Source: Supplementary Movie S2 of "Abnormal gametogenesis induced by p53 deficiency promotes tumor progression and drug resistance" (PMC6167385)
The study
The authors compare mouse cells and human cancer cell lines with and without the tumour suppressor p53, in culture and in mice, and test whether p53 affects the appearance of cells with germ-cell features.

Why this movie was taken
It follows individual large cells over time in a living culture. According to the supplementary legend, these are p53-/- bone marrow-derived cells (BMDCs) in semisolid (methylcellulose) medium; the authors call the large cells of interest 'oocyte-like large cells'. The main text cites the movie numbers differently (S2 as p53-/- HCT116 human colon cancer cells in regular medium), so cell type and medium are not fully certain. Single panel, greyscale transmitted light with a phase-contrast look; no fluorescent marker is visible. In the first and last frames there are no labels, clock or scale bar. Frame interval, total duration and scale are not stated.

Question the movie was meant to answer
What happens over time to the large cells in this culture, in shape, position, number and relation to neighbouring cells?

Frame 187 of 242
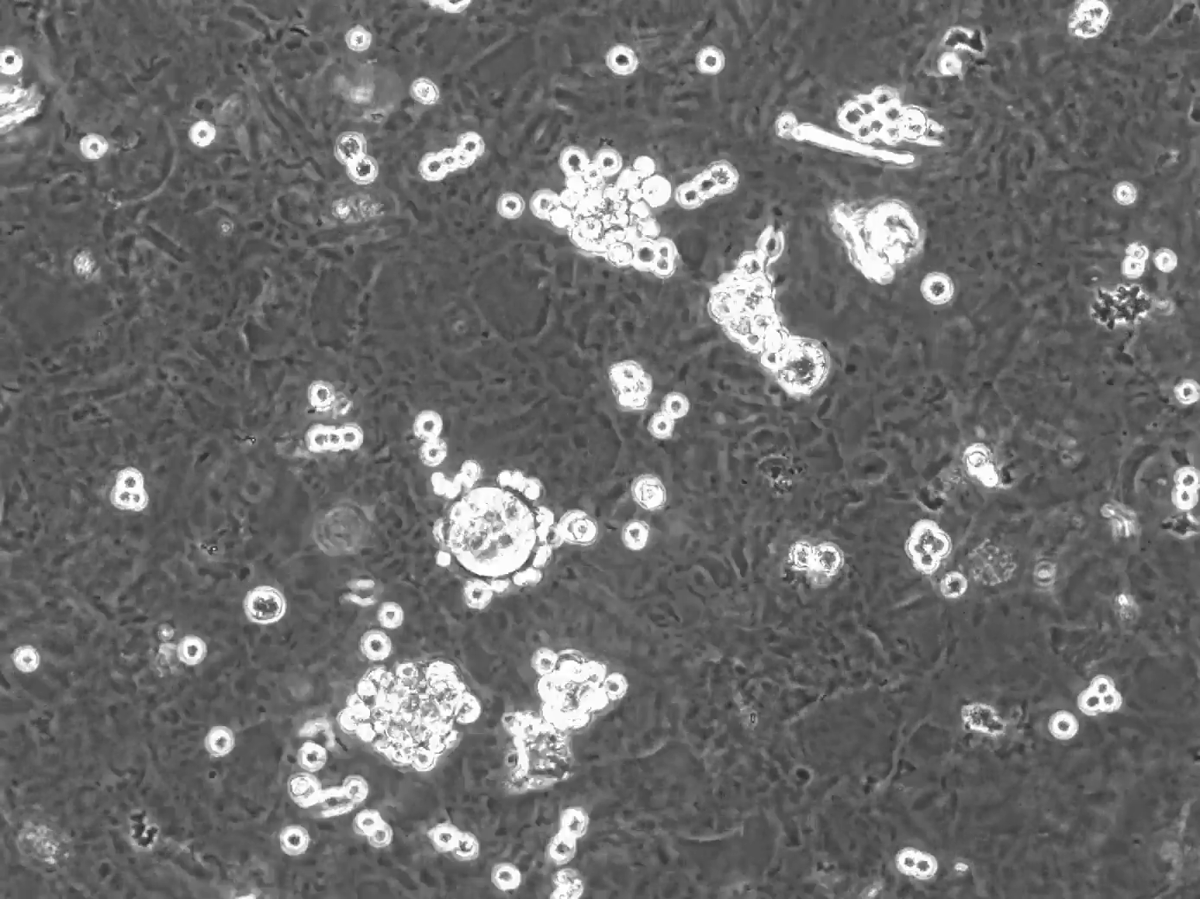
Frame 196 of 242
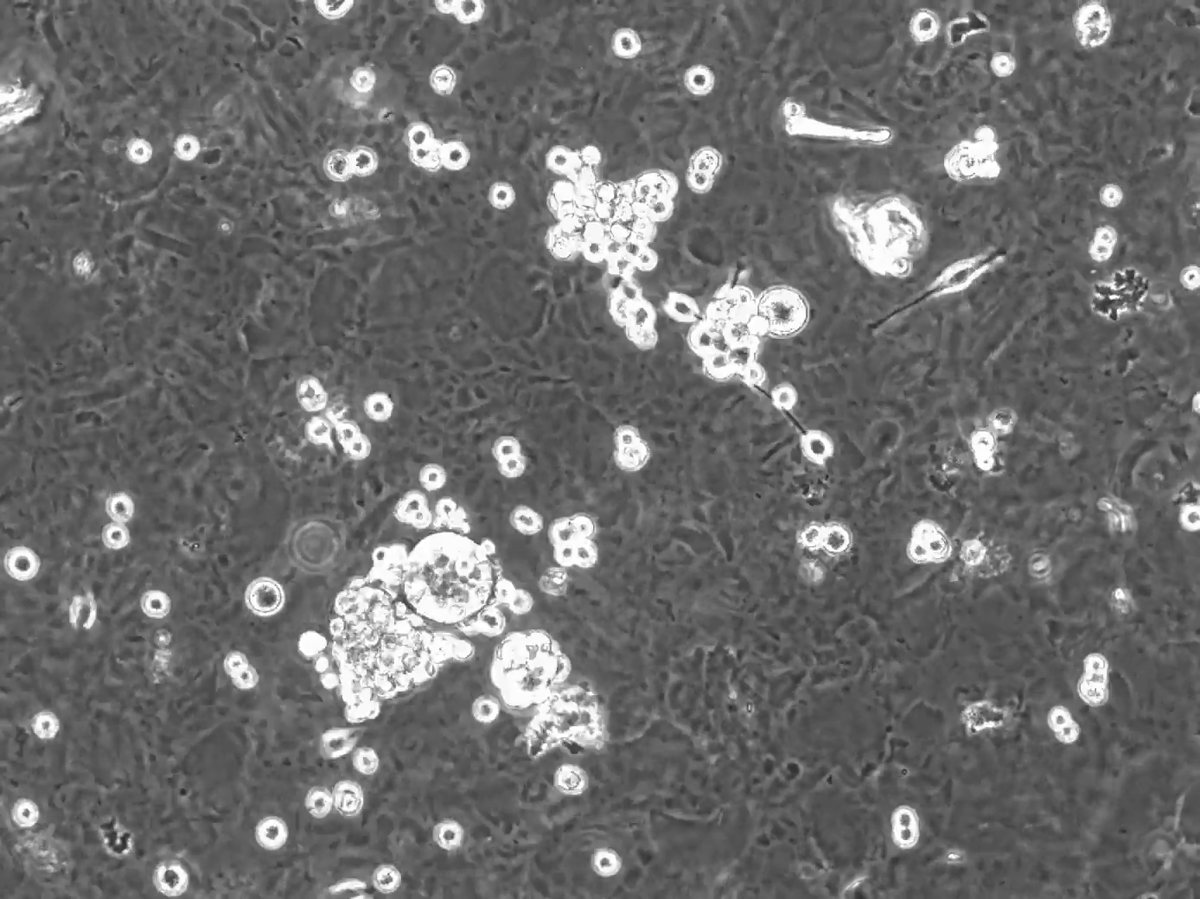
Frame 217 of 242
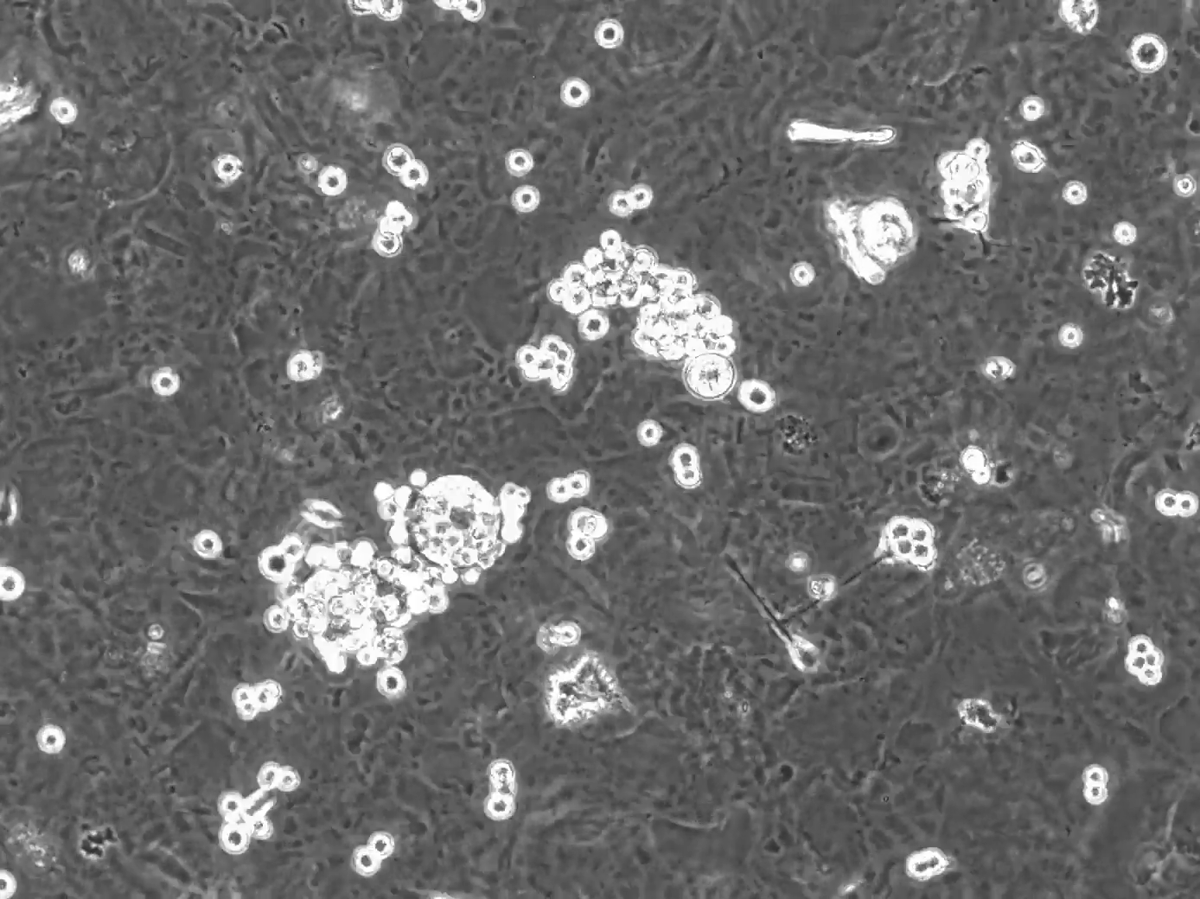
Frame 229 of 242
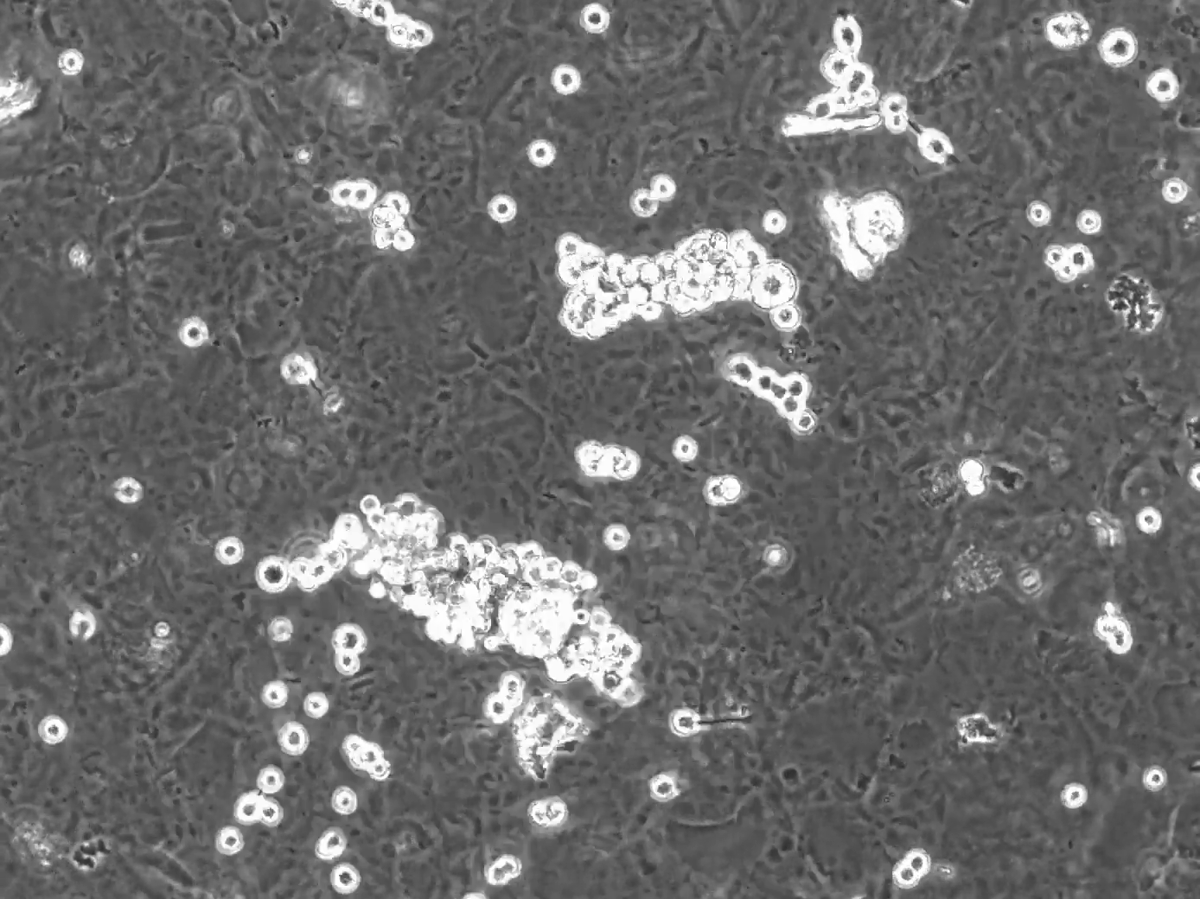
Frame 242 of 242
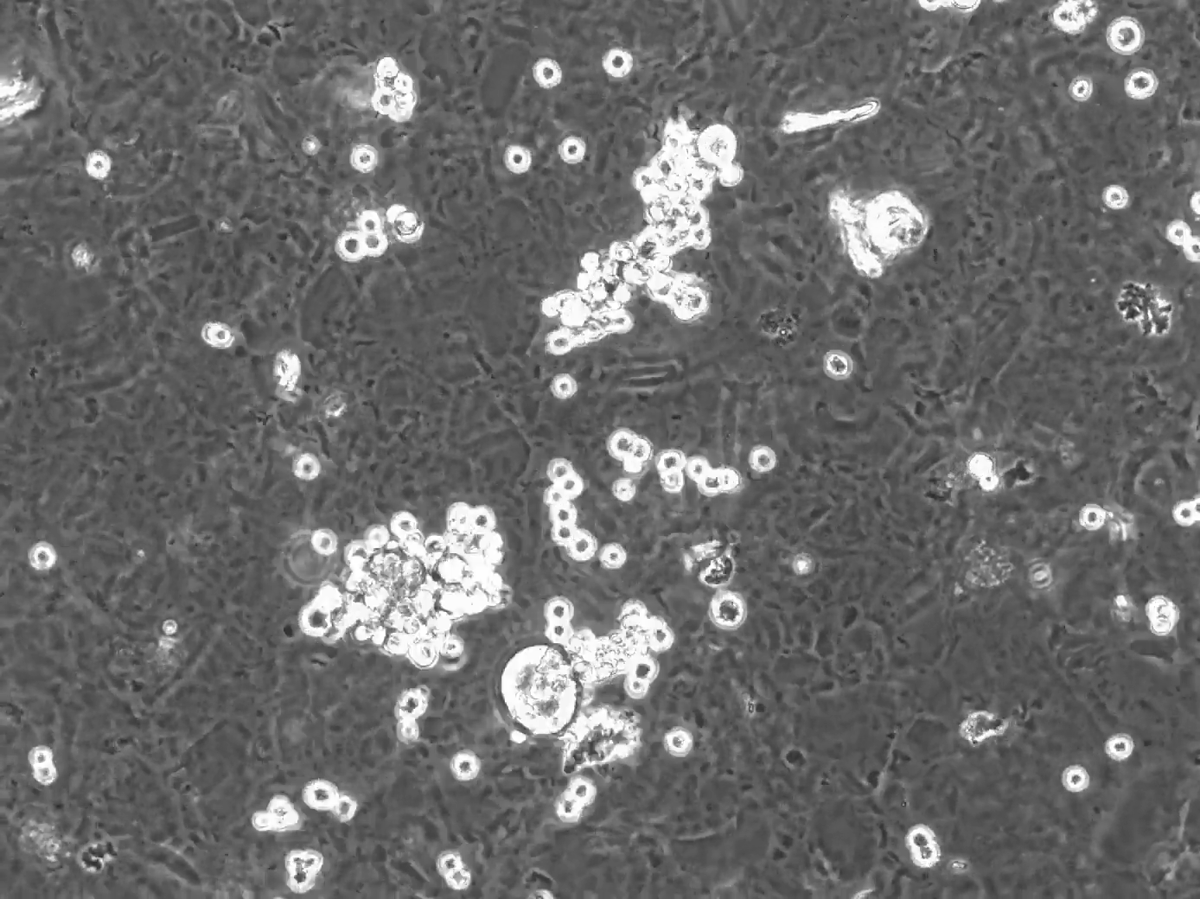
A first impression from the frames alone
The large cell loses its roundness, becomes angular and lobed, then rounds up when the mass lets go. Seen: after staying round for more than 220 frames, the cell is oval at 228, has no traceable rim at 229, has flat sides, corners and a side lobe at 235, and is nearly round at 242. At 235 it is wedged between the small-cell mass and the fixed ragged body; by 242 the granular mass has separated and only a smaller group remains attached. Inference: this looks like a tug-of-war between a movable mass and a fixed anchor, followed by elastic recoil. If so, the object is a deformable body under surface tension, not a rigid shell or bead. The smooth, clear border and lobe at 235 also allow active spreading or protrusion by the large cell itself. Thickness is unknown, so volume change cannot be judged.

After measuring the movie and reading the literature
Round giant cell briefly deforms, then rounds again
One giant cell in one film of a bone-marrow culture goes through about thirteen frames of pear, spindle and lobed shapes and is round again before the neighbouring cell mass lets go, so it is soft, but whether it moves itself or is pulled by small cells cannot be told.

What cannot be tested comes first: this film has no actin or myosin marker, z-stack, clock or p53+/+ partner, and the event is one episode in one cell. The cause of the shape change is therefore open, and the one test of force I could run leaned against my first reading.

A giant cell about 90 pixels across, coated with small cells, is round in nearly every frame from 91 to 225 and in most of frames 1-58; frames 60-90 are too blurred to judge. From 226 to 238 it becomes pointed, pear-shaped, triangular, a spindle, a long curved body, angular with a lobe, and D-shaped. Aspect ratio rises from 1.03 to 2.45 at 234 and is 1.01 at 239. It is not a single clean cycle: the cell is nearly round at 230 and flattened again at 240. The circle-edge score falls and recovers only partly. No splice, duplicate or focus change explains it.

Softness of this cell is seen. The first reader's tug-of-war is not supported: at 226-228 and at the peak the ragged 'anchor' is 30-87 pixels away, and the cell is circular at 239 while the mass is still about 3 pixels off; the mass is clearly separate only at 241-242. That is the reader's own refutation condition. One point in its favour remains: at 239 the cell is 27 pixels clear of the ragged body.

Do small neighbours pull it? Of 24 corners in the deformed frames, 20 have something beside them against 16.6 expected by chance (P = 0.09). That leans towards pulling without establishing it. Four free corners, and a round cell at 239 that is 96% covered, keep self-driven change possible. I put an active contribution at 45% and neighbour pulling alone at 43%.

The authors do not report the event. I looked at Figs 1, 5, 6, S1 and S4 and all supplementary text. Their S1 legend says round and multinuclear giant HCT116 cells can switch mutually. The spindle form appears in 0 of 2 other movies; slower loss and return of roundness in 2 of 2. The nearest paper opened reports marrow giant cells with lively pseudopodia and irregular outlines, and rounding after loss of adhesion is well known. What is left as new is one example.

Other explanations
1. Passive deformation by attached moving small cells alone, about 43%. For: 20 of 24 corners touched; flat face at 237 against the small-cell group. Against: not above chance at the usual level; similar cover at 224-225 and even higher at 239 with a round cell.
2. Tug-of-war with the ragged body and recoil on release (the first reader's), about 7%. For: contact or near-contact at 230-233 and 235-238. Against: 3 of 3 measured onset frames (226-228) and the peak frame are out of contact; rounding at 239 precedes the mass gap; near-round at 241 while touching the ragged body. A short squeeze is not excluded. In its favour, 239 does coincide with a 27 px gap from the ragged body.
3. Outline of overlying cells or a swap of object, about 5%. Against: a continuous border is followed in all but 229 and 231. No z-stack.
4. Focus, drift or splice, below 3%.

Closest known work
Nearest opened: PMC10320956 (passages): mouse bone-marrow large multinucleated cells, 20-100 um in suspension, with rapidly moving pseudopodia, budding, bursting, fusion, and rounded, irregular or rectangular forms. Same: tissue and shape changes. Left as new: only one instance, in a culture labelled p53-/- BMDC, of a quick spindle-and-lobe episode followed by re-rounding, not found in the passages read.
PMC6167385 (source, opened): round and spread giant cells switch mutually in HCT116; differs in cell type and slow spreading.
PMC10165398 (passages): HeLa cells round by actomyosin and ERM activity on losing adhesion; sphere as minimal-energy shape; differs in enzymatic release and ordinary cell size.
PMC6494422 (abstract only): megakaryocytes tether and engulf neutrophils; a possible identity, no shape test.
PMC9957731 (abstract only): long time-lapse of polyploid giant cancer cells; shape cycle not checked.

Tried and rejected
Whole-movie backward tracking lost the cell; the shorter run was used. Corner-neighbour test run: 20 of 24 against 16.6 expected, P = 0.09, which lowered the active reading. It also contradicted my impression that the 235 lobe tip carries a small cell: that tip scored free. Fitted radius after recovery is 39-40 px in 239, 241 and 242 but 47 px in 240, against 43-46 px in nearly all of 187-225: shrinkage not claimed. Area not interpreted: 4900-7700 px with hand tracing. Germ-cell or embryo identity cannot be judged from phase contrast.

